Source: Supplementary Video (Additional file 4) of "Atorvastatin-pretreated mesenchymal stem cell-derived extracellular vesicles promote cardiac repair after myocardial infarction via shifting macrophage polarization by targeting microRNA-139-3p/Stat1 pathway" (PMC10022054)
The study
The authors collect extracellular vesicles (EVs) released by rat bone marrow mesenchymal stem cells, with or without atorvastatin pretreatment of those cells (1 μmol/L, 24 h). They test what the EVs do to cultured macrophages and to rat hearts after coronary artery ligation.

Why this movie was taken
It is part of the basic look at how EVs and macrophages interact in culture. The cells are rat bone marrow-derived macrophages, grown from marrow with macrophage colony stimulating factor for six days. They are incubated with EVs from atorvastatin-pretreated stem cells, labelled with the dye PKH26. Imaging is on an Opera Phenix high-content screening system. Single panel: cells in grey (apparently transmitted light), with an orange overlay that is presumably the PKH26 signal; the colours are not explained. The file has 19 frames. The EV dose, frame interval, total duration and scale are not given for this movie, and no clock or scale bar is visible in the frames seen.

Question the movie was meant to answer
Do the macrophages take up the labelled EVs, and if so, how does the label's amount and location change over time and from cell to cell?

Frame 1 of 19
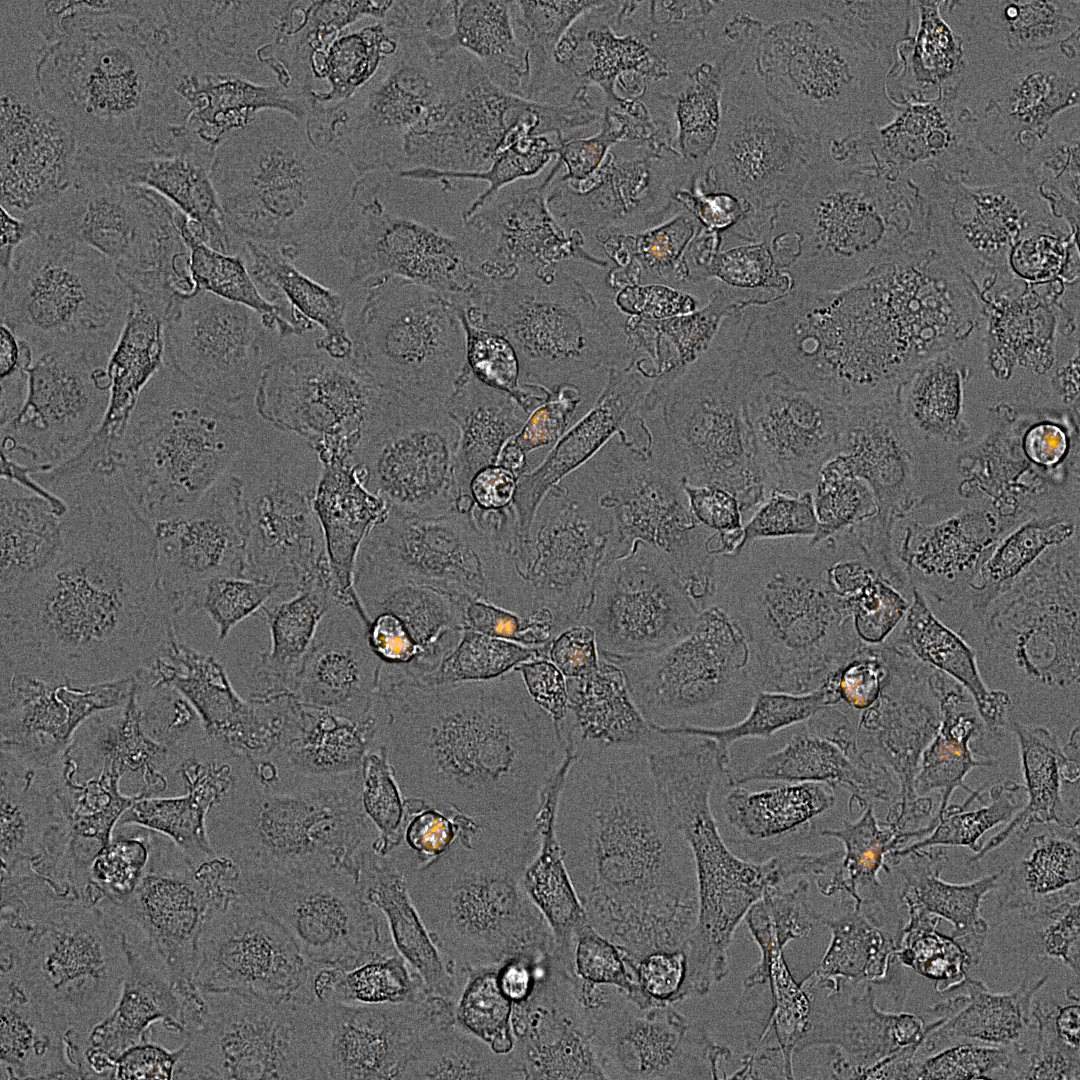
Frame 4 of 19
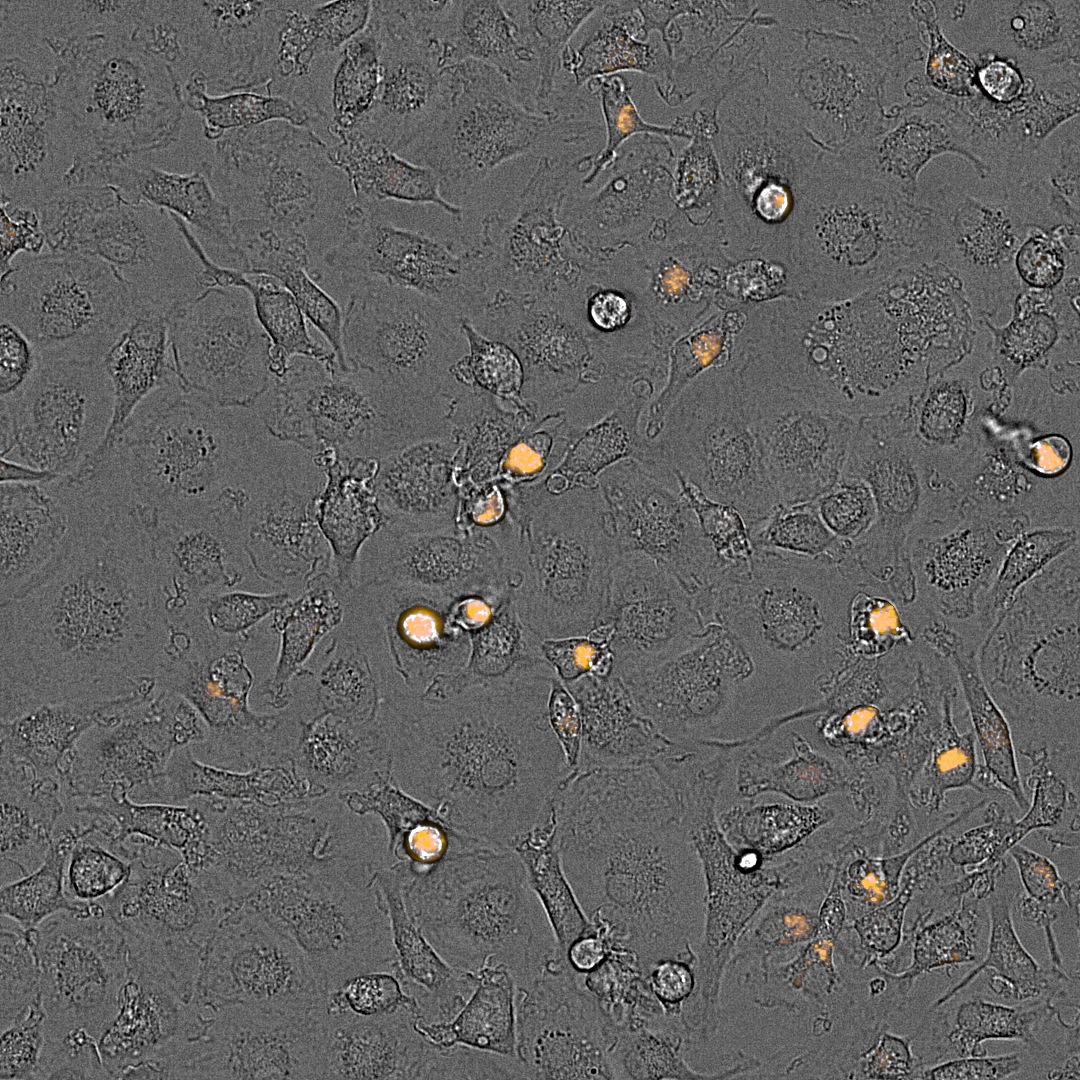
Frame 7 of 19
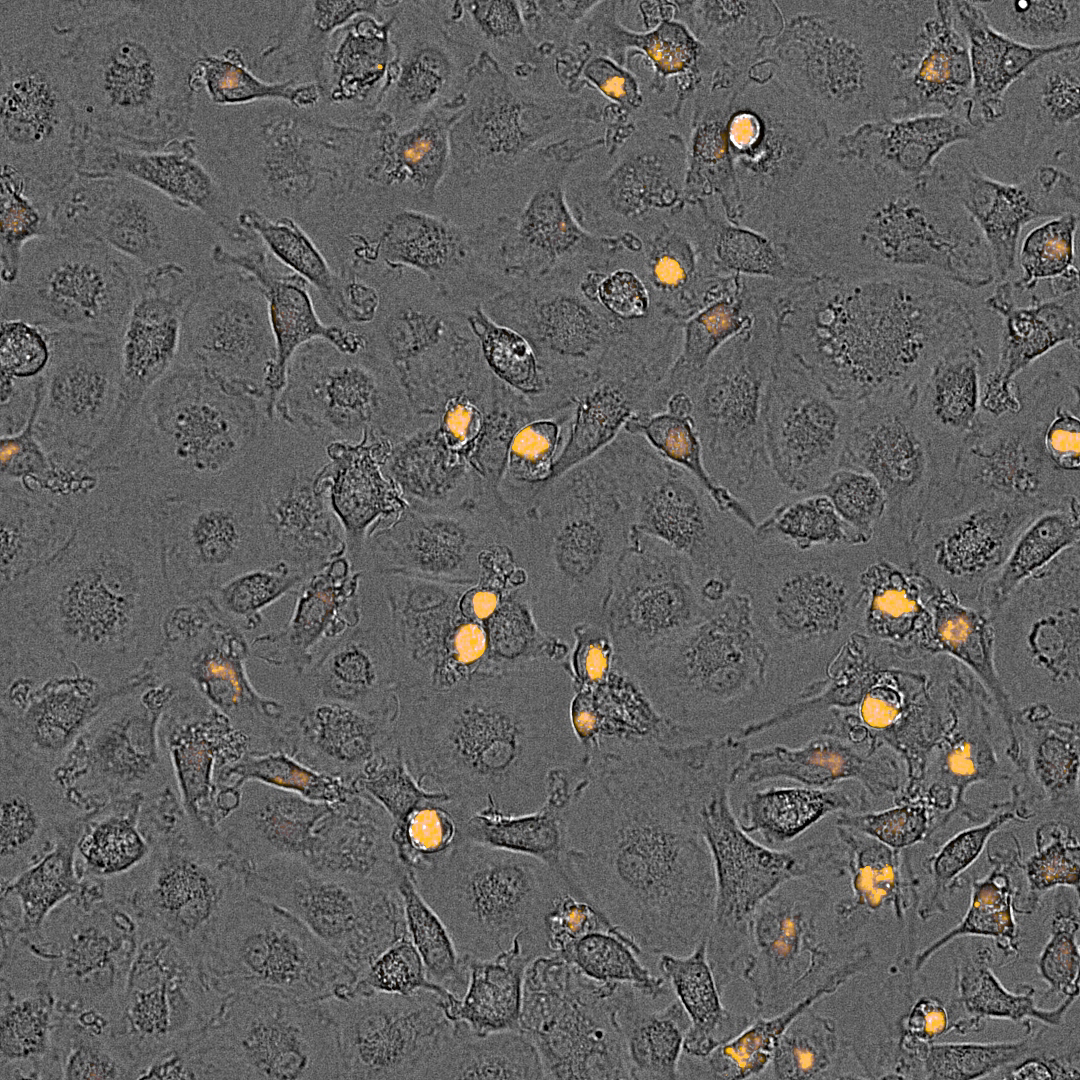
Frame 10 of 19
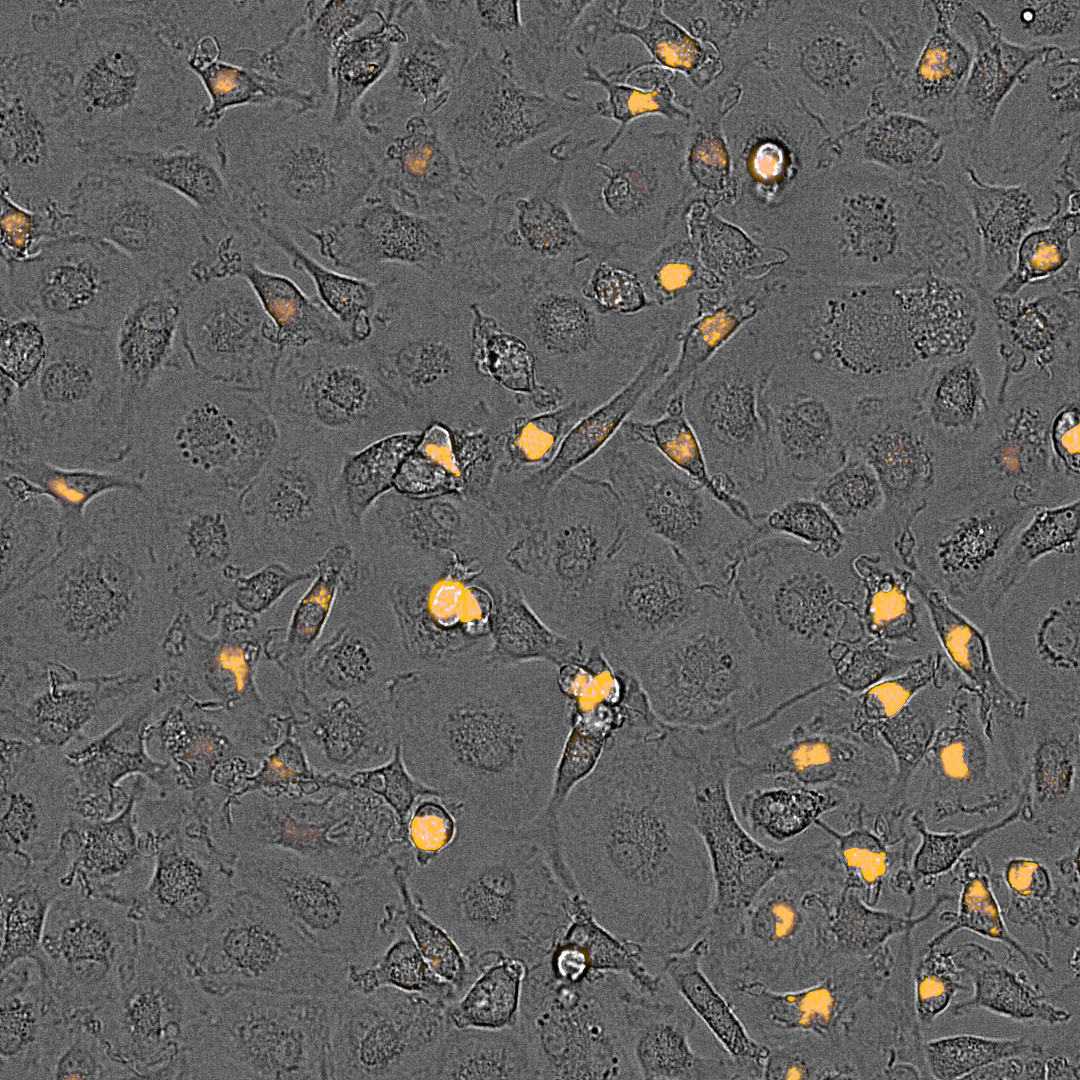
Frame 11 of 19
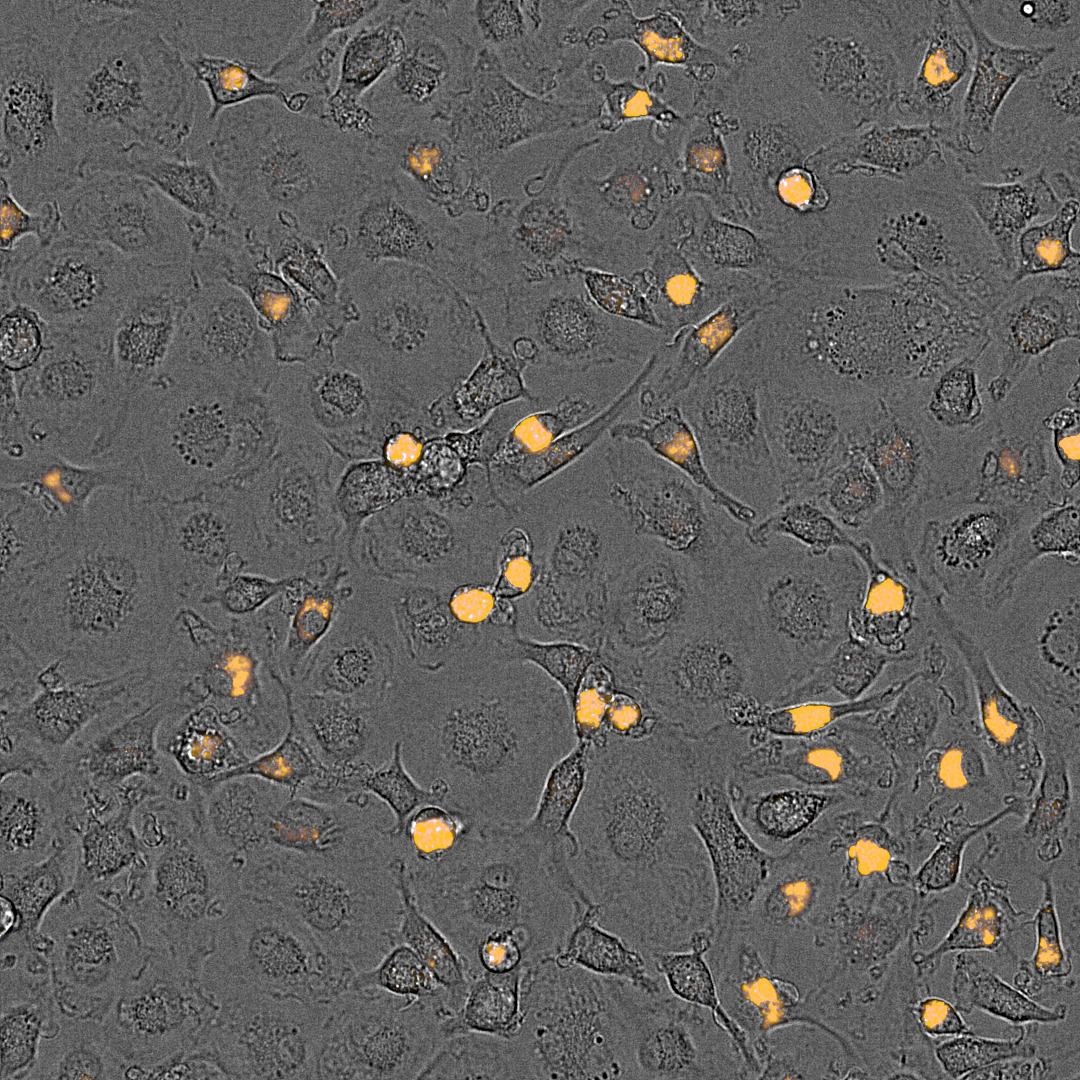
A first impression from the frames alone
Loading may follow motility as much as shape: stationary flat cells stay blank while roaming cells fill. Frames: most broad cells keep nearly the same position for 18 frames and stay blank, while many cells that load heavily move, round up and re-spread. Inference: roaming cells could sweep up EVs or dye particles that have settled on the dish, so area explored would set the dose. Alternatively, motility and uptake may both reflect one macrophage state. A broad cell in the lower-right group and a round cell below centre load almost in place, so motion is not strictly required. The notes stress shape, not area explored.

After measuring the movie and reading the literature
Macrophages can fill with vesicles without roaming
In one movie, flat parked macrophages mostly stay dark, but 14 of 39 tracked cells that took up the vesicle dye filled strongly while moving no more than flat cells typically do, so roaming is not needed, although a weak link between movement and uptake cannot be ruled out.

Macrophages grown from marrow appear here as broad, granular, well-spread cells and as smaller compact, spindle or rounded ones. The first reader saw that spread cells sit still and stay dark while many roaming cells fill with dye, and proposed that roaming cells collect more because they explore more of the dish.

What cannot be settled comes first. Most roaming unlabelled cells could not be followed, so I cannot compare the chance of loading for a moving and a still compact cell. In a frame-18 list of 78 compact cells that included dark ones, label was weakly related to step size (rho 0.21-0.31) though not clearly to net travel, and tracking failed more often for strongly labelled cells. Of about 12 compact cells picked before loading and followed in place, only 2 filled strongly. These results leave room for a modest motility link.

The flat-cell part holds. Of about 23 spread cells picked in frame 1 and followed reliably, 22 stayed dark and one became dim. Some of that darkness may be display, because weak signal appears clipped to grey and Fig. 3A shows dispersed puncta in many cells.

The area-explored part is not supported. Among 39 loading tracks, each checked in image strips, swept area did not predict loading rate (rho = -0.01) or final label (-0.20, p=0.23), and six variants all had intervals across zero. Fourteen of the 39 filled strongly while moving little more than a typical flat cell; tracks 8, 11 and 13 go from faint to saturated on the spot. A wandering bipolar cell stayed dim. The tracks were selected for being labelled, and a true correlation of 0.3 would be detected only 45% of the time.

The simplest reading, about 60% likely, is that loading follows a cell's class or state, which also tends to set shape, mobility and onset. Early contrast, a rough compactness measure, relates weakly to final label (0.32, p=0.05) and also to motility and start time, so these factors are entangled. The cause was not tested.

The passages and figures I read report only that uptake was observed. The nearest known result is morphotype-linked uptake in human macrophages (PMC6581961); in dendritic cells, migration opposes capture. What is left as new is small: strong loading can occur nearly in place, in one field without replicate, control, scale or clock.

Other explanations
1. Area explored sets the dose (sweeping settled EVs): about 10% as main cause. For: group motion difference, weak step-label link. Against: 14 of 39 near-stationary strong loaders, no link with swept area, no label deposited or cleared between cells seen (weak because low signal appears cut off).
2. Motility and uptake both read out one macrophage state: about 50% as a contributor, overlapping with the best reading. For: contrast, Rg and onset all correlate, weak step-label link. Against: no motion-gain link within the 39 loaders.
3. Display floor and thickness: low signal appears cut to neutral grey and high signal saturates, so thin flat cells may hold dispersed label below the floor: about 40% as a contributor. For: Fig. 3A shows spread puncta in what look like broad cells. Against: one flat cell and several disc-like cells do cross the floor.
4. Reverse direction, loading or rounding makes cells move: not excluded. Previous step vs next gain was 0.08; gain-to-later-motion was not tested.
5. Label passed from rounded or dying cells to neighbours: possible in clusters; isolated loaders such as track 11 argue against it as the only route.
6. PKH aggregates or free dye: would change what is taken up; no dye-only movie.

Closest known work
Nearest: PMC6581961 (opened). Round and spindle human monocyte-derived macrophages coexist in one culture, and it states that the round morphotype has greater capacity to bind/take up apoptotic cells. Same: uptake differs by morphotype. Differs: human cells, apoptotic-cell cargo, no motility. Left as new here: only the live-imaging detail that strong EV-dye loading can occur nearly in place, 14 of 39 tracks.
PMC4510452 (opened): round and spindle macrophages in one dish differ in transcriptional, antigenic and functional profile; proteome data, no EV uptake.
PMC4491822 (opened): in confined dendritic cells fast migration and macropinocytic capture are antagonistic. Same: motility vs uptake in live phagocytes. Differs: cell type, microchannels; my data do not establish a negative link.
PMC11766853 (opened): nanoparticle encapsulation differs between leader and peripheral breast cancer cells in a scratch assay; no individual speed-dose test in the passages read, not macrophages.
PMC8911762 (opened): settling of gold-nanorod agglomerates raises RAW264.7 uptake, with a two-decade cell-to-cell spread; no motility. It supports sedimentation as a possible dose route in general.

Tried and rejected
Drift as the source of apparent motion: removed. Frame 19 dropped as duplicate. First flat-cell list rejected as evidence of darkness because it was drawn from unlabelled cells; replaced by the frame-1 list. Identity swaps found in strips and truncated or excluded. Template tracking of roaming unlabelled compact cells failed for most. In the frame-18 compact census some tracks are visibly wrong, one round cell was followed twice, and labelled cells are easier to notice; tightening by tracker score is only a partial remedy. Label tracks required visible label for at least 8 frames, so they cannot test why other cells never load. Within-cell step vs gain was -0.24 (p=6e-4) before adjustment and -0.15 after adjusting for label and time; not claimed as an effect. Depletion tracks on the dish: none seen, weak test. Searches for substrate-bound EV uptake by moving cells or phagokinetic tracks found nothing closer.

